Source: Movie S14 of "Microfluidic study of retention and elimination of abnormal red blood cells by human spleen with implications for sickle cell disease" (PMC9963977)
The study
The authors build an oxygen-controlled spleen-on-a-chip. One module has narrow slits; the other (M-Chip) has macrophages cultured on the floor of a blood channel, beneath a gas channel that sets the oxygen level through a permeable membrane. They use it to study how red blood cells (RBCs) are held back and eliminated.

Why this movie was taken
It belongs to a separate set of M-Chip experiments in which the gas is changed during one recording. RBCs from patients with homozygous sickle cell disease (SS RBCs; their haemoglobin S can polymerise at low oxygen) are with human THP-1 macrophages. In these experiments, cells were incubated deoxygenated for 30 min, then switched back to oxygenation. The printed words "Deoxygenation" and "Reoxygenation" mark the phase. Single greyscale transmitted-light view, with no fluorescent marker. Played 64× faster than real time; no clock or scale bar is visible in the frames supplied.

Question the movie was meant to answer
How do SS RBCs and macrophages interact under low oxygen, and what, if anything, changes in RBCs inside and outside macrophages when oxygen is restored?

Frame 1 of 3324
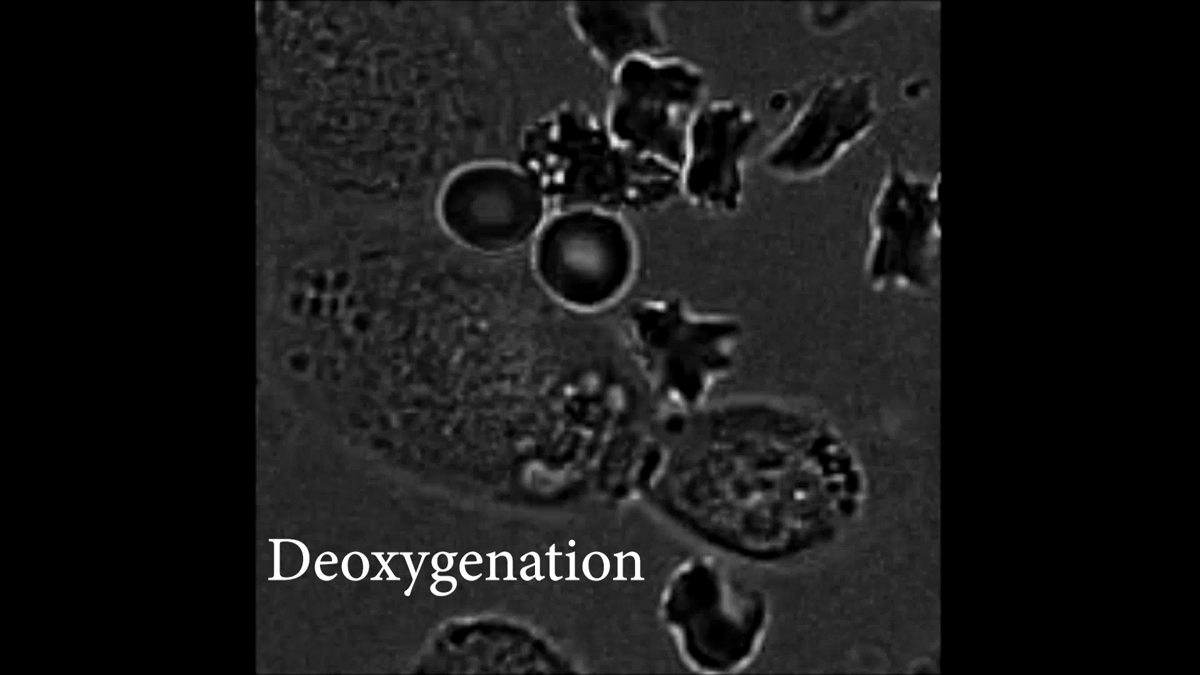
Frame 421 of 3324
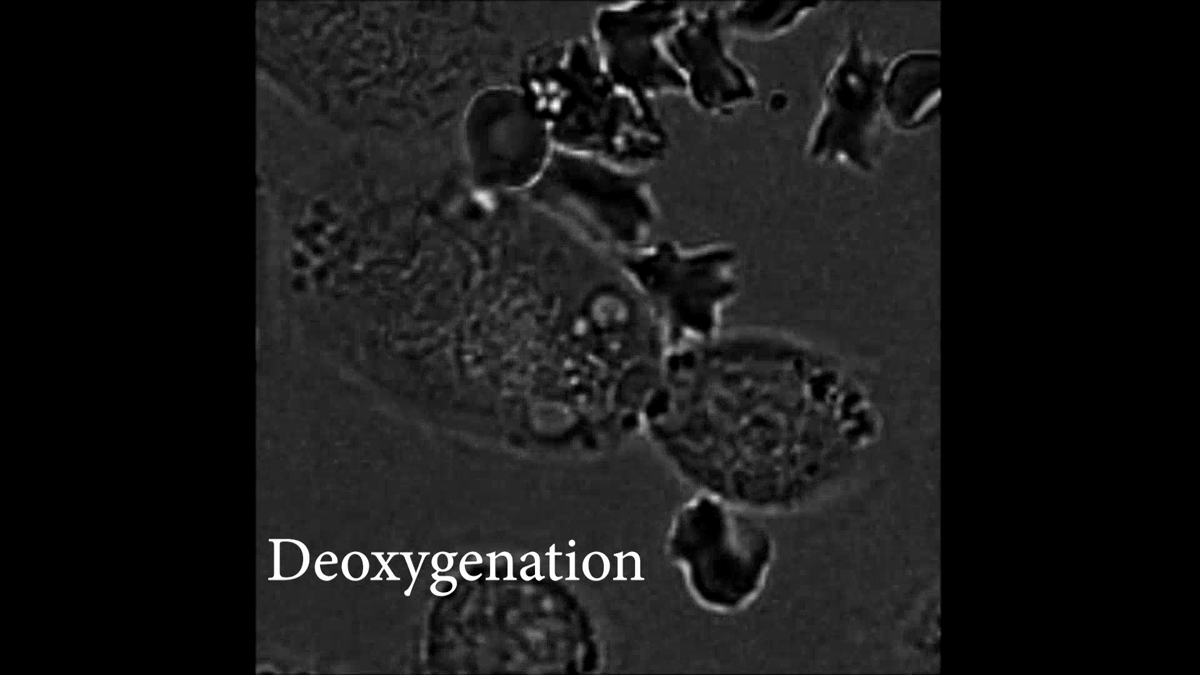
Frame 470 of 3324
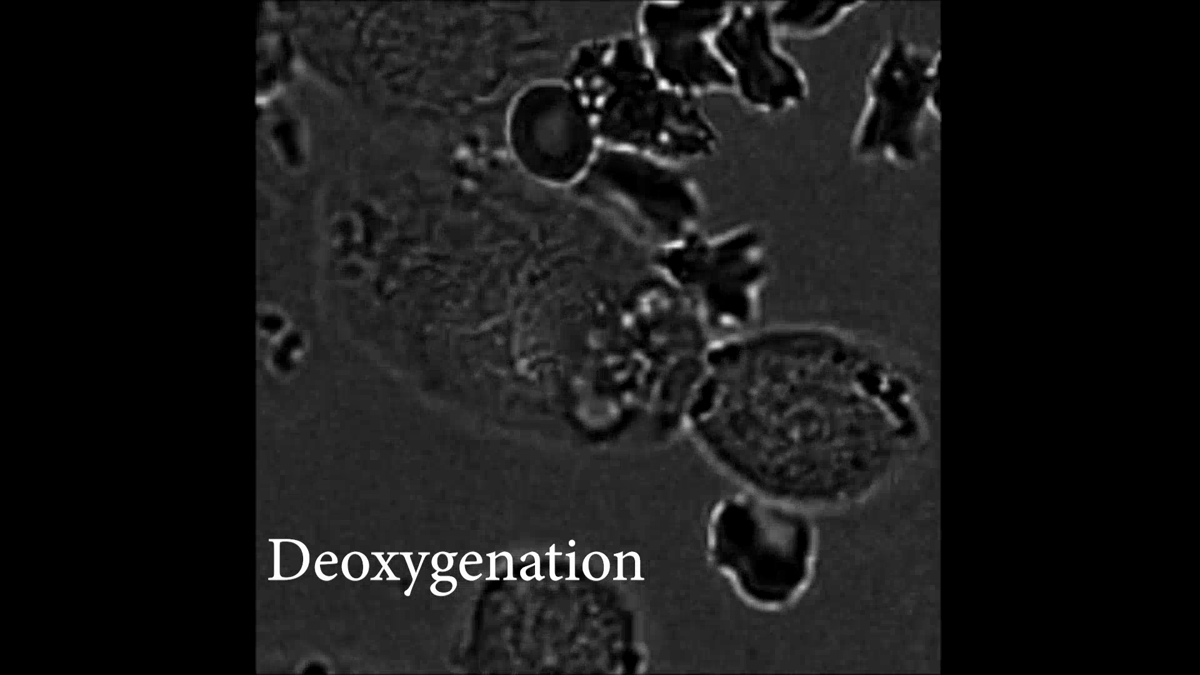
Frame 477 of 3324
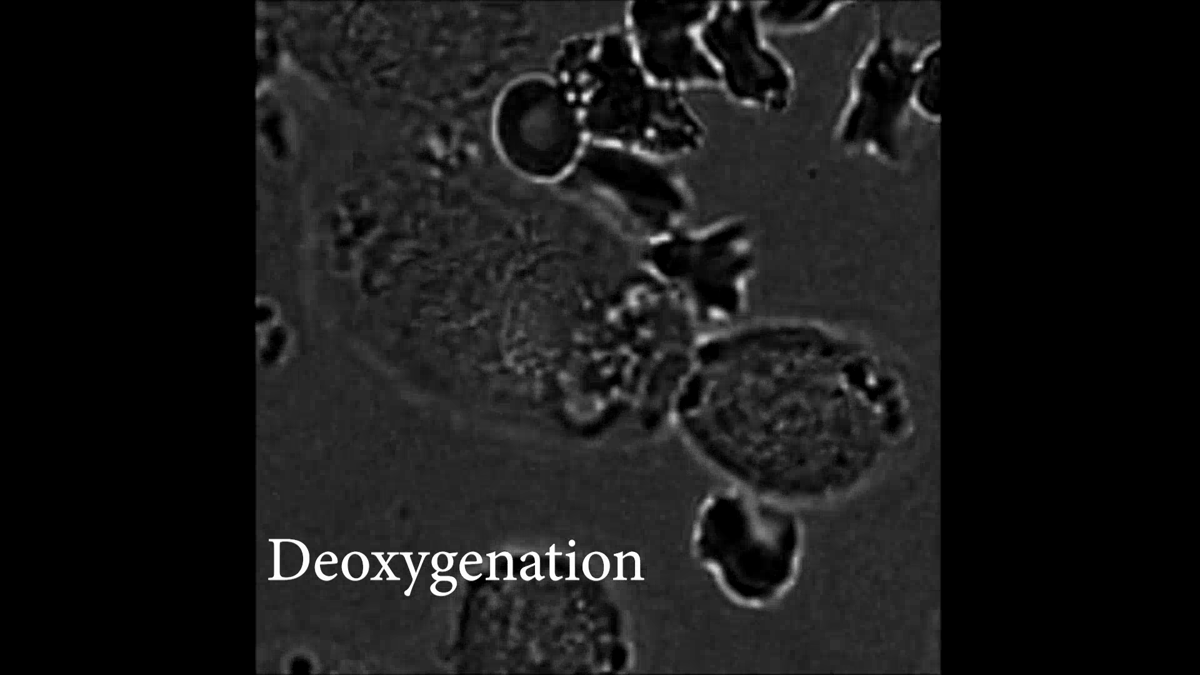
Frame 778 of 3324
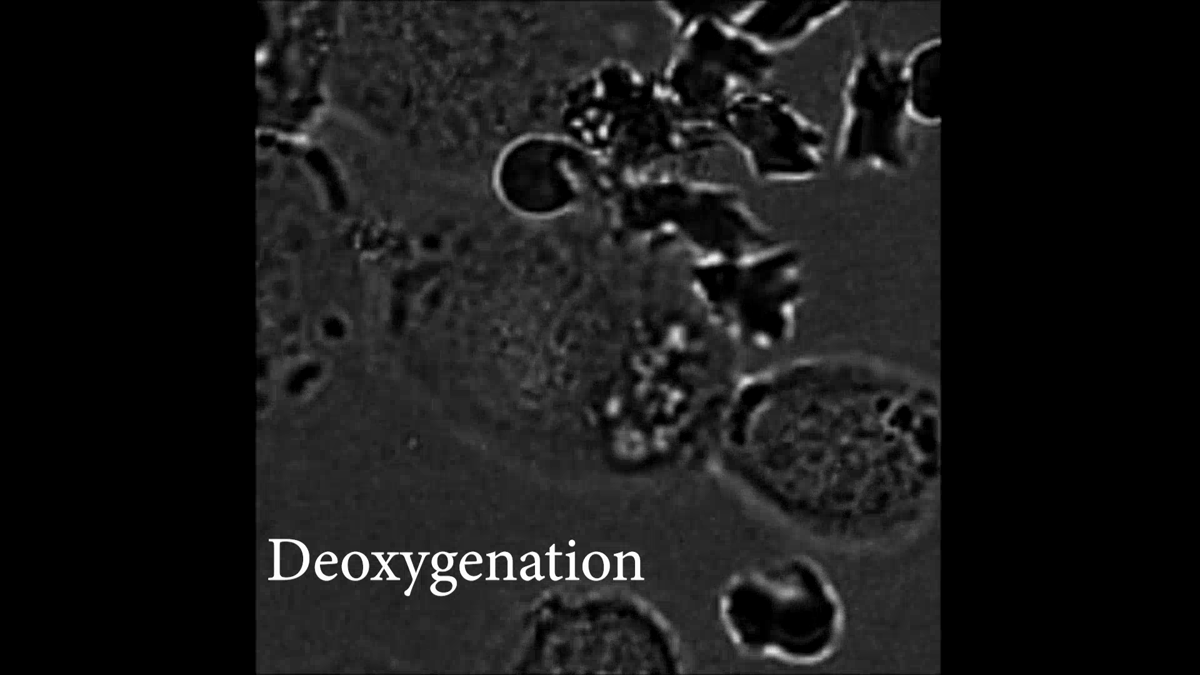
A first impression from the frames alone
Both probable captures began as the least distorted cells, while the star-shaped cell escaped. Seen: the two smooth round cells of frame 1 become the two dark, soft-edged bodies at the large macrophage. The star-shaped cell lies by the macrophage junction for many frames but becomes a free disc. Established knowledge: target shape and stiffness can affect phagocytosis. Inference: rigid spicules may hinder wrapping, or the smooth cells may carry different surface ligands. This complicates the idea that visible sickling marks a cell for uptake. One of the two had elongated before its capture, and both uptakes are unproven.

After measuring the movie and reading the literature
Smooth cells changed shape before being eaten
Two red cells that were smooth at the start appear to have been taken in by one macrophage, but one sickled just before it was wrapped and the other first shrank to a small ball, so this single movie does not show that spikes protect a red cell from being eaten.

What could not be tested comes first. The movie has no membrane stain, so no uptake in it is proved. It holds one star-shaped cell at the macrophage, so no rate can be drawn.

The first reader's tracing is largely right. Two dark, soft-edged bodies appear in or under the large macrophage, and 2 of 2 began as smooth cells: one traced, one probable. The star-shaped cell, 1 of 1, ended as a free disc. The reader had also noted that one cell elongated before capture and that both uptakes were unproven.

The right-hand smooth cell is almost perfectly round at frame 313 and round at 343. Between 343 and 361 it collapses into an elongated dark body, and then a bright macrophage sheet lies along it. The left-hand cell does not visibly sickle; it is cupped, shrinks to a small sphere by 763-799, and seems to sink between about 1531 and 1999, with part of the handover hidden. So 0 of 2 were unchanged smooth cells when taken in. The star abuts the macrophage for many frames, stays spiky until oxygen returns, and rounds at 1261-1285 to a full-size disc.

Some evidence favours the reader. At least two other distorted or spiky cells were held at the macrophage to the end as small beads, and none was shown to be engulfed. In S15 another star cell escaped. Against the reader, S13 shows an angular, spiky cell enclosed and S11 an elongated sickled cell. S10 shows a smooth cell eaten after being cupped. These are single chosen examples, and S13's cell is not a many-armed star. A hindrance specific to star shapes is therefore not excluded.

The source paper's Fig. 5A already follows these two cells as its non-sickled and sickled examples, and its first panel shows the 'sickled' one still round. It reports internalisation in 5.2 min (n=26) against 24.4 min (n=25). Those times include only cells that were eaten. The text does not mention the smooth start or the star cell.

Shape measures are limited: frame-1 contours separate the cells poorly, two bead fits failed, and automatic tracking failed.

The best reading, about 70%, is that starting shape was mistaken for shape at uptake. Why the star escaped is unknown; its position is a plausible reason but untested. What is left over is a remark about three cells, so interest is low.

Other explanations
1. Star-shaped spicules hinder wrapping (about 20%). For: star escaped 1 of 1 in S14 and 1 more in S15; held spiky cells in S14 were not engulfed. Against: S13's angular, spiky cell was enclosed; the paper reports internalisation in 5.2 +/- 2.4 min for sickled (n=26) and 24.4 +/- 17.3 min for non-sickled cells under hypoxia (n=25). Those times cover only eaten cells, so they do not test the chance of being eaten. Needed: many cells scored by shape at contact and by outcome; cannot be run on these movies.
2. Position and competition: the smooth cells lay along the macrophage edge and the star touched mainly by a tip, while the macrophage held several cells. This can act together with the best explanation or with rival 1. Inference; not separable with one star.
3. Different ligands, cell age or IgG: cannot tell. Methods describe IgG opsonisation; I did not establish which movies used it. Needed: staining.
4. Identity swap of the left-hand cell (about 20%): handover at 1880-1950 partly hidden. Fig. 5A's blue arrow points into the same area at 62 min.
5. Focus artefact for the shape change at 343-361 (below 5%): neighbours stay in focus, although focus and stage shifts occur elsewhere in the movie (seen).

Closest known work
Nearest opened: PMC9963977 (the source). Same: same cells, same movie, both fates labelled, and sickled cells taken up faster. Left over: the explicit note that the 'sickled' example was smooth at contact and sickled within 6-18 movie frames, and that one star neighbour escaped; two remarks on single cells, not a new finding.
PMC13696960 (passages opened): signalling model of red cell clearance in sickle disease; states that direct mechanical input is not yet included and cites Sosale 2015 for stiffer targets being engulfed despite CD47.
PMC4296014 (Sosale 2015; attempted, not available): known here only through that citation.
PMC10094208 (passages opened): review; passages found do not treat spicules and wrapping.
PMC9284186 and PMC12998087 (abstract openings only): stressed red cells and macrophage uptake; fibre rigidity and frustrated phagocytosis.

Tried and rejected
Template tracking of six cells gave wrong positions and was discarded; a drift-corrected version returned nothing. Contour fits fail for crowded beads 3 and 4 and are noisy for 349-361. My earlier wording that spiky cells were 'caught' was narrowed to 'held': none was shown engulfed in S14. 'Spikes always block uptake' was rejected after S13; a weaker hindrance of star-shaped cells was not excluded, and its probability was raised from 10% to 20%. Sosale 2015 could not be opened.

